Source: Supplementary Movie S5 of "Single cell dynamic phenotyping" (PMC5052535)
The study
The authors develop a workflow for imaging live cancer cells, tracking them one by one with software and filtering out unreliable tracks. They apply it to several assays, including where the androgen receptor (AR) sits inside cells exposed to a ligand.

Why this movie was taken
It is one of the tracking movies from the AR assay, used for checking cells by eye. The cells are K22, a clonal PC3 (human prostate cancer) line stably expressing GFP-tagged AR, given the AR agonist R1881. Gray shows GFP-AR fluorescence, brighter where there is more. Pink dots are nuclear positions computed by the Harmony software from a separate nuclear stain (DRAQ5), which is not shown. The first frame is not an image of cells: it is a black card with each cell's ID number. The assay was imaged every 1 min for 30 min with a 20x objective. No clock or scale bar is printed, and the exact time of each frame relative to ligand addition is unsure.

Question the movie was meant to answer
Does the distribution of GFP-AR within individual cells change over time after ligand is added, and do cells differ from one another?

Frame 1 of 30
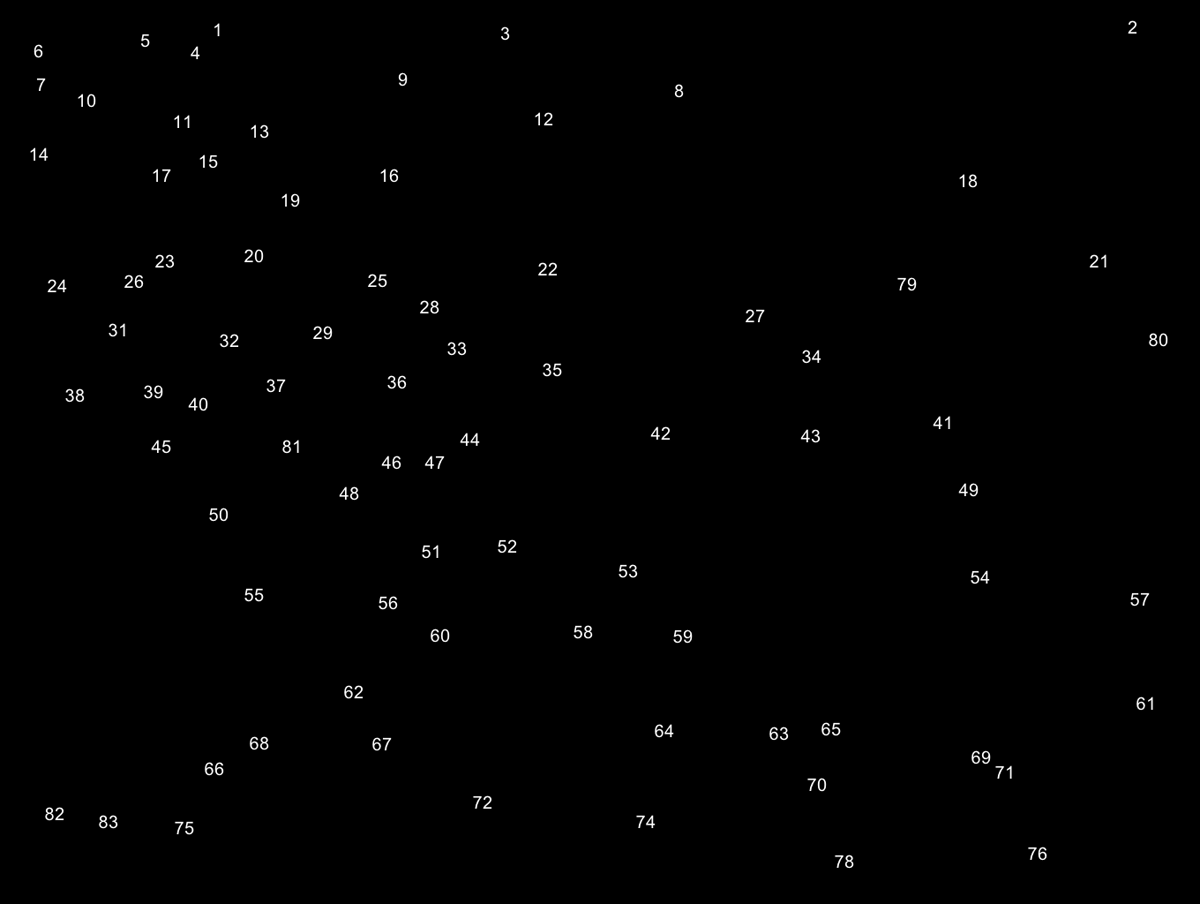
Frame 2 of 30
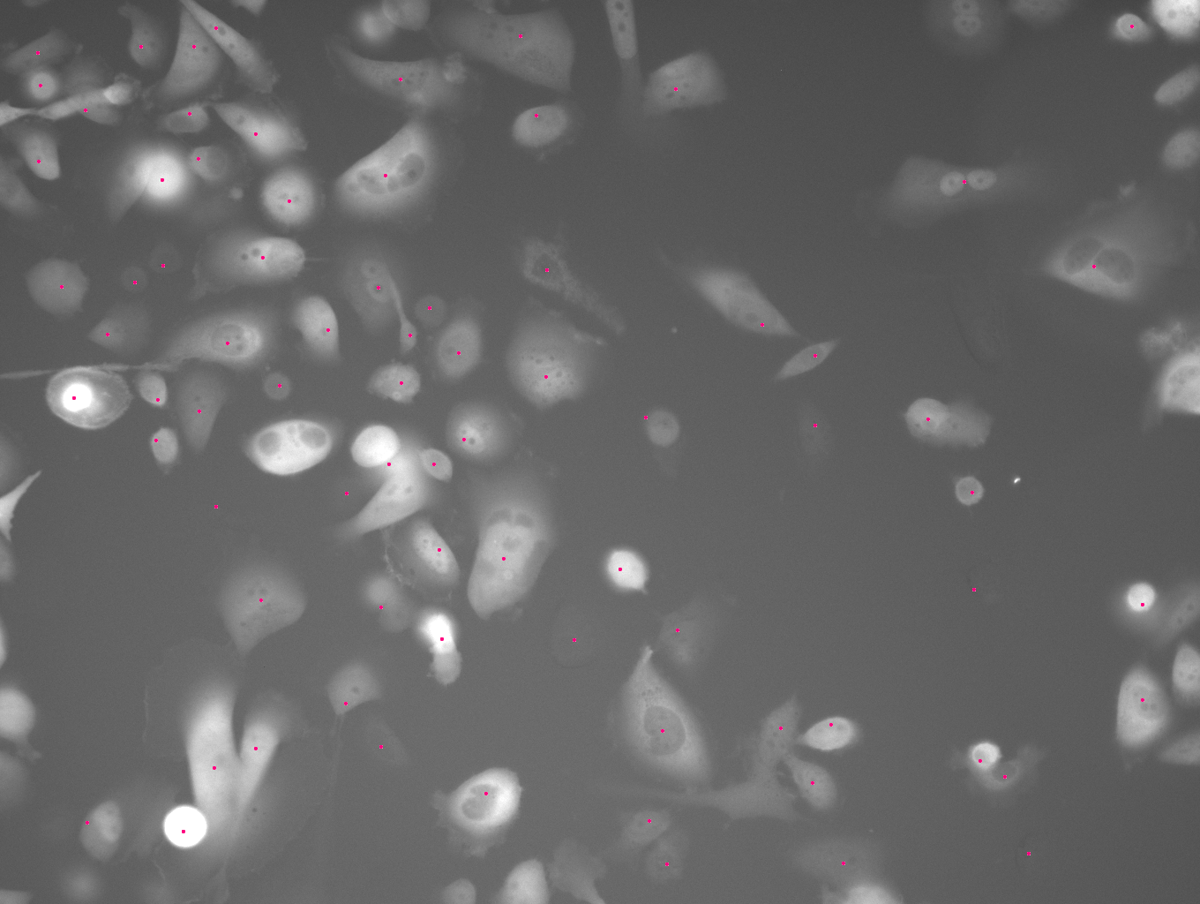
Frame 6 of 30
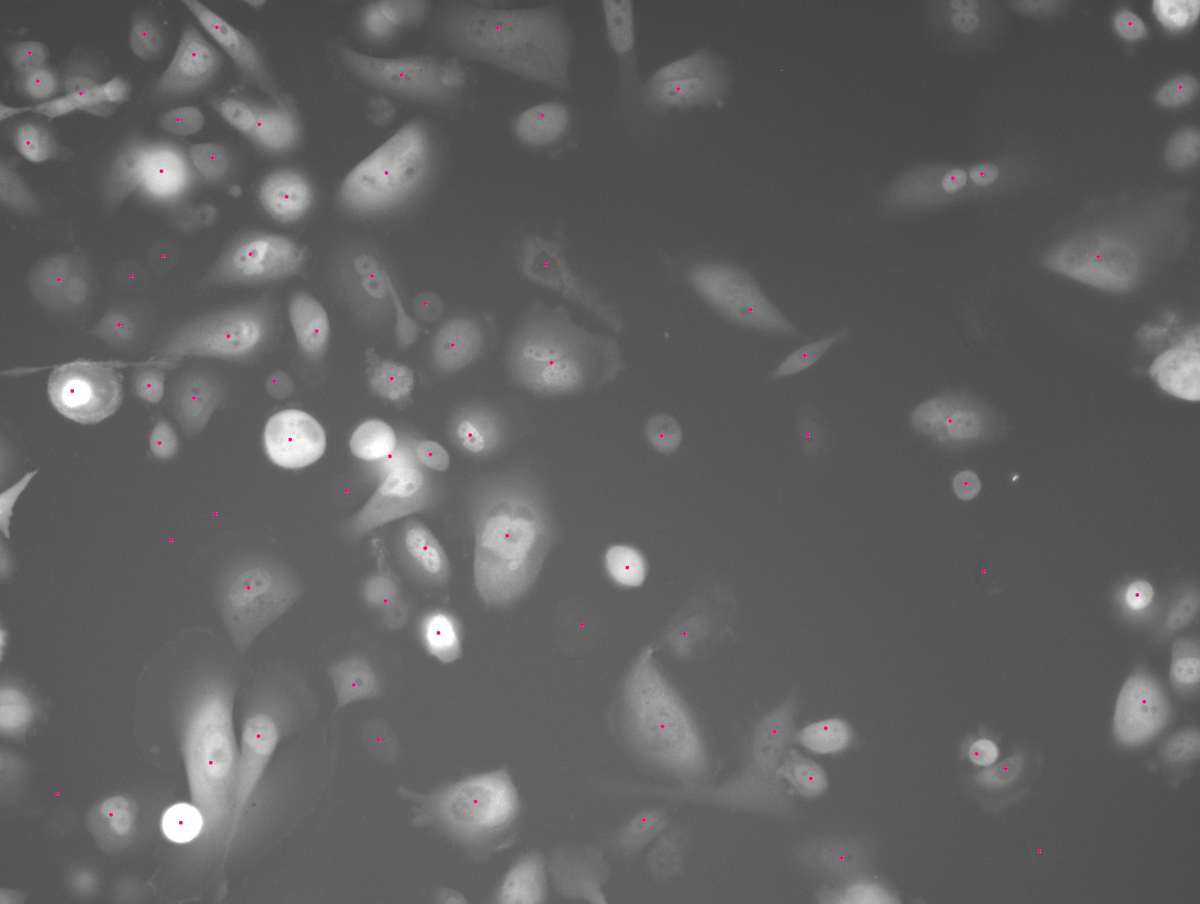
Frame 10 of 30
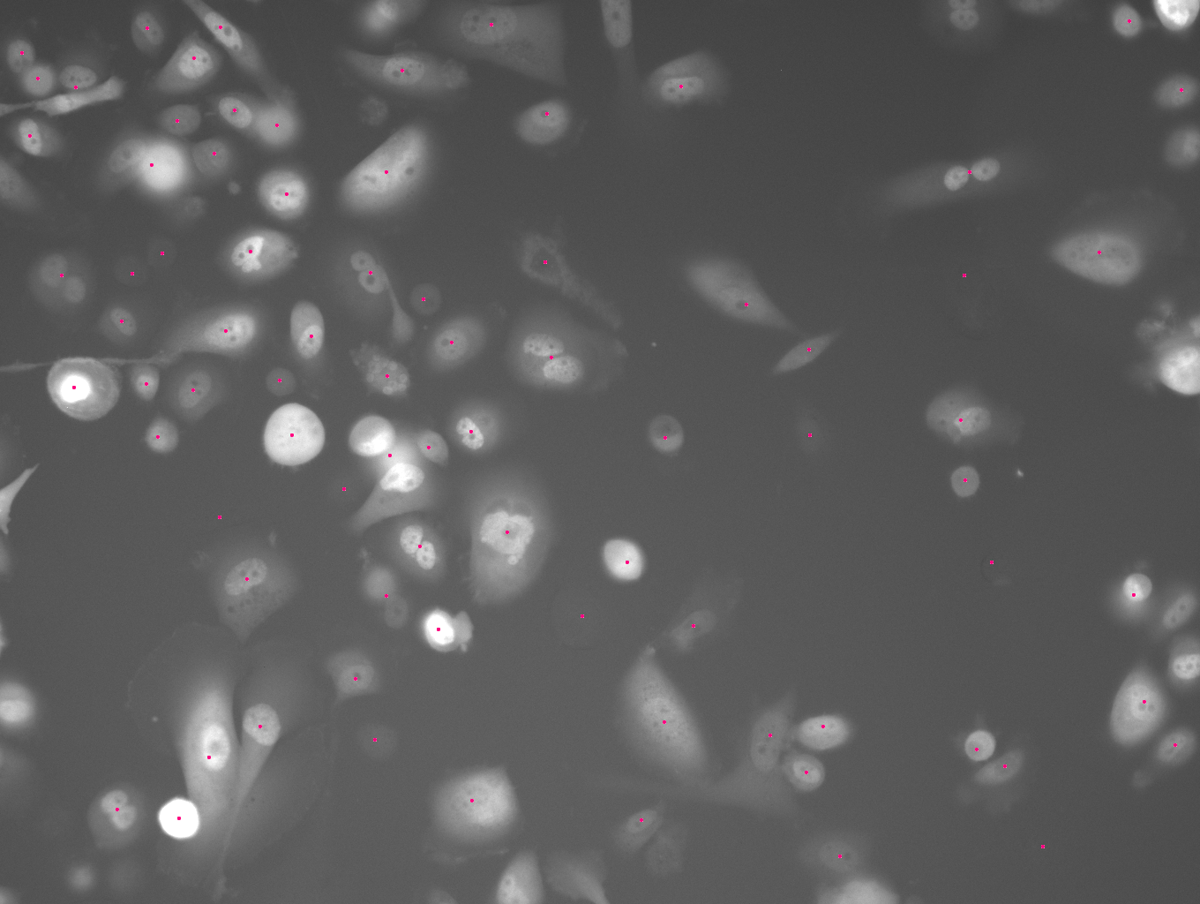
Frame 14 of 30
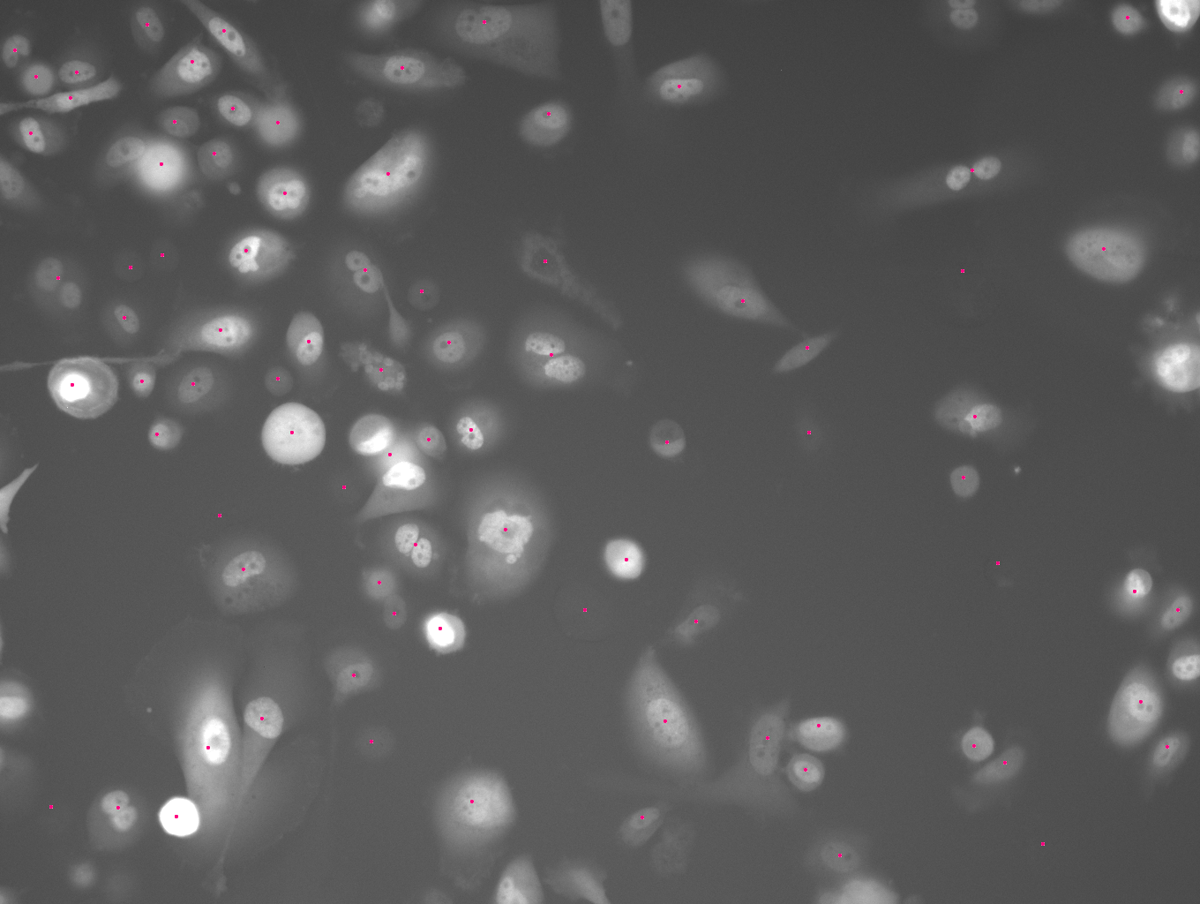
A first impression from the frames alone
Cells with the darkest starting nuclei also round up or retract early, as their nuclei fill. Seen: 81 changes from an oval with two dark nuclei to a smooth sphere by about frame 8. Cell 72 throws out a ragged edge at frames 4-5, then becomes compact by about frame 11. Cell 21 loses its corner by frame 14, and the thin sheet near 63 largely withdraws by about frame 12. Cell 64 starts with a dark nucleus but stays spread, so rounding is not needed for import. Inference: the early clustering fits a shared trigger such as medium or ligand addition, dye, temperature or light. A subgroup of cells could be both poorly primed for import and mechanically excitable. Flatness may also simply make dark nuclei easier to see.

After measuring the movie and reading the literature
Many cells shrink; dark starting nuclei predict nothing
A few cells do round up or pull in as the fluorescent receptor fills their nuclei, but about two thirds of the measured cells shrink over the half hour, and in 62 cells of this movie and 138 of a sister movie a low starting nuclear signal did not predict it; the cause of the shrinkage is untested.

The missing test comes first: no mock-treated, dye-free or low-light movie is supplied, so the cause of any shape change here is untested.

The individual changes are real in three of three named cells. Cell 81 goes from an oval with two dark nuclei to a sphere, mostly by frames 4-6. Cell 21 loses about 40% of its footprint by frame 12. Cell 72 becomes rounder by frame 10, though its area falls only much later. The thin sheet near cells 63 and 65 fades gradually and is still visible at frame 20.

The proposed link is not there. In 62 tracked cells, starting nuclear-to-cytoplasmic ratio does not predict early loss of area (rho -0.01, p 0.95), and in 138 cells of sister movie S4 it does not either (rho -0.09, p 0.30). Over 10% early loss occurs in 4 of 6 dark cells and 30 of 56 others. The small differences lean toward the reader's claim, but six cells give little power. Cell 8, whose nucleus is not dark, shrinks as strikingly; dark cell 22 barely changes.

The timing claim is partly right. About half of the field-wide loss of 20% falls in the first third of the movie, and 17 of 28 strong shrinkers reach their half-way point by frame 14, as do 41 of 61 in S4. It is a smooth, front-loaded decline, not a burst, and 25 of 62 cells lose over 10% later. Overall 41 of 62 cells lose over 10% by frame 30, and 21 do not.

Why it happens is inference. Handling, temperature, dye or light is my leading guess, because the Methods describe dye loading, manual liquid addition and a thermal shift, and untagged cells in S1 also shrink and lose spindle-shaped nuclei. Against that guess, S1 hardly shrinks in its first frames, so it does not reproduce the early phase; its cell outlines are only a dye haze, and its interval and ligand status are not printed. A ligand effect therefore stays open.

The pattern probably looked convincing because larger cells have lower starting ratios (rho -0.45), which makes dark nuclei and moving edges easy to see together, although size itself did not predict early loss.

The paper reports ratio heterogeneity and non-responders; its Fig. 3d shows a non-responder that rounds without import. Supplementary Figs S2g, S5 and S6 were read only as legends. The nearest other paper opened, PMC4776155, follows AR entry in clonal PC3 GFP-AR cells without discussing retraction in the passages read. Nothing new is supported, so I score it low.

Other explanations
(a) Dark-nucleus cells as an excitable, import-poor subgroup: about 5%. FOR: 81, 21 and 72 change early; 4 of 6 dark cells lose over 10% early; by frame 30 the six are at a median of about 0.77 against 0.82 overall. AGAINST: rho near 0 in 62 and 138 cells; 30 of 56 other cells also lose over 10% early. (b) Visibility bias, flat cells both show dark nuclei and have edge to lose: about 55% as the reason it was noticed. FOR: starting area against N/C rho -0.45, p 0.0003 (S5), -0.22, p 0.01 (S4). AGAINST: starting area did not predict early fractional loss (rho -0.14, p 0.28). (c) R1881 contracts cells by rapid androgen signalling: about 15%. FOR: early phase present in both R1881 movies and not in S1. AGAINST: later rounding in S1; untested without mock. (d) Signal leaving thin sheets by import or bleaching rather than edge movement: contributes (total signal 0.885 in S5; the sheet dims in place). AGAINST as the whole cause: normalised thresholds give the same loss and outlines of 81, 21 and 8 change. (e) Focus or drift: minor in S5; S4 drifts about 25 px, so its values are rougher. (f) Rounding alters apparent N/C through thickness: not tested.

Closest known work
Nearest opened: PMC4776155 (passages): clonal PC3 GFP-AR, translocation in 20-30 min; notes R1881 is photodegradable; retraction not mentioned in passages returned. PMC5052535 (source, opened): same cells, N/C heterogeneity and thermal shift, no test of shape. PMC8718804 (opened, passages): blue light changes motility and gene expression of PC3-GFP, over hours, not rounding. Not opened: PMC1318463, PMC2629475 (membrane androgen receptor and cytoskeleton), PMC7691988 (cell geometry and SMYD3 localisation), PMC6035388 (shape change and YAP1 localisation). What is left as new: nothing supported; the proposed dark-start link was not found in print but fails the test here.

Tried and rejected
Dot tracking and watershed footprints; whole-field footprint at three fixed and two normalised thresholds; drift, brightness, saturation and duplicate checks; dot N/C replaced by hand N/C for 14 cells (some rough, e.g. 0.50 on track 9); dark sets of 6 and 10; exclusion of area jumps; area, circularity and eccentricity. None linked dark start to retraction. The area measure finds cells 21, 81 and 8 seen by eye, misses cell 72's early rounding (circularity finds it), and gives at least some segmentation artefacts (the edge cell on track 0 drops to 0.34). Dark cells 16 and 64 keep their outline but still lose 17% and 11% by frame 12 and about 34% and 23% by frame 30, so they are not strict non-shrinkers; cell 22 is (5%, 8%). S2 and S3 not opened.

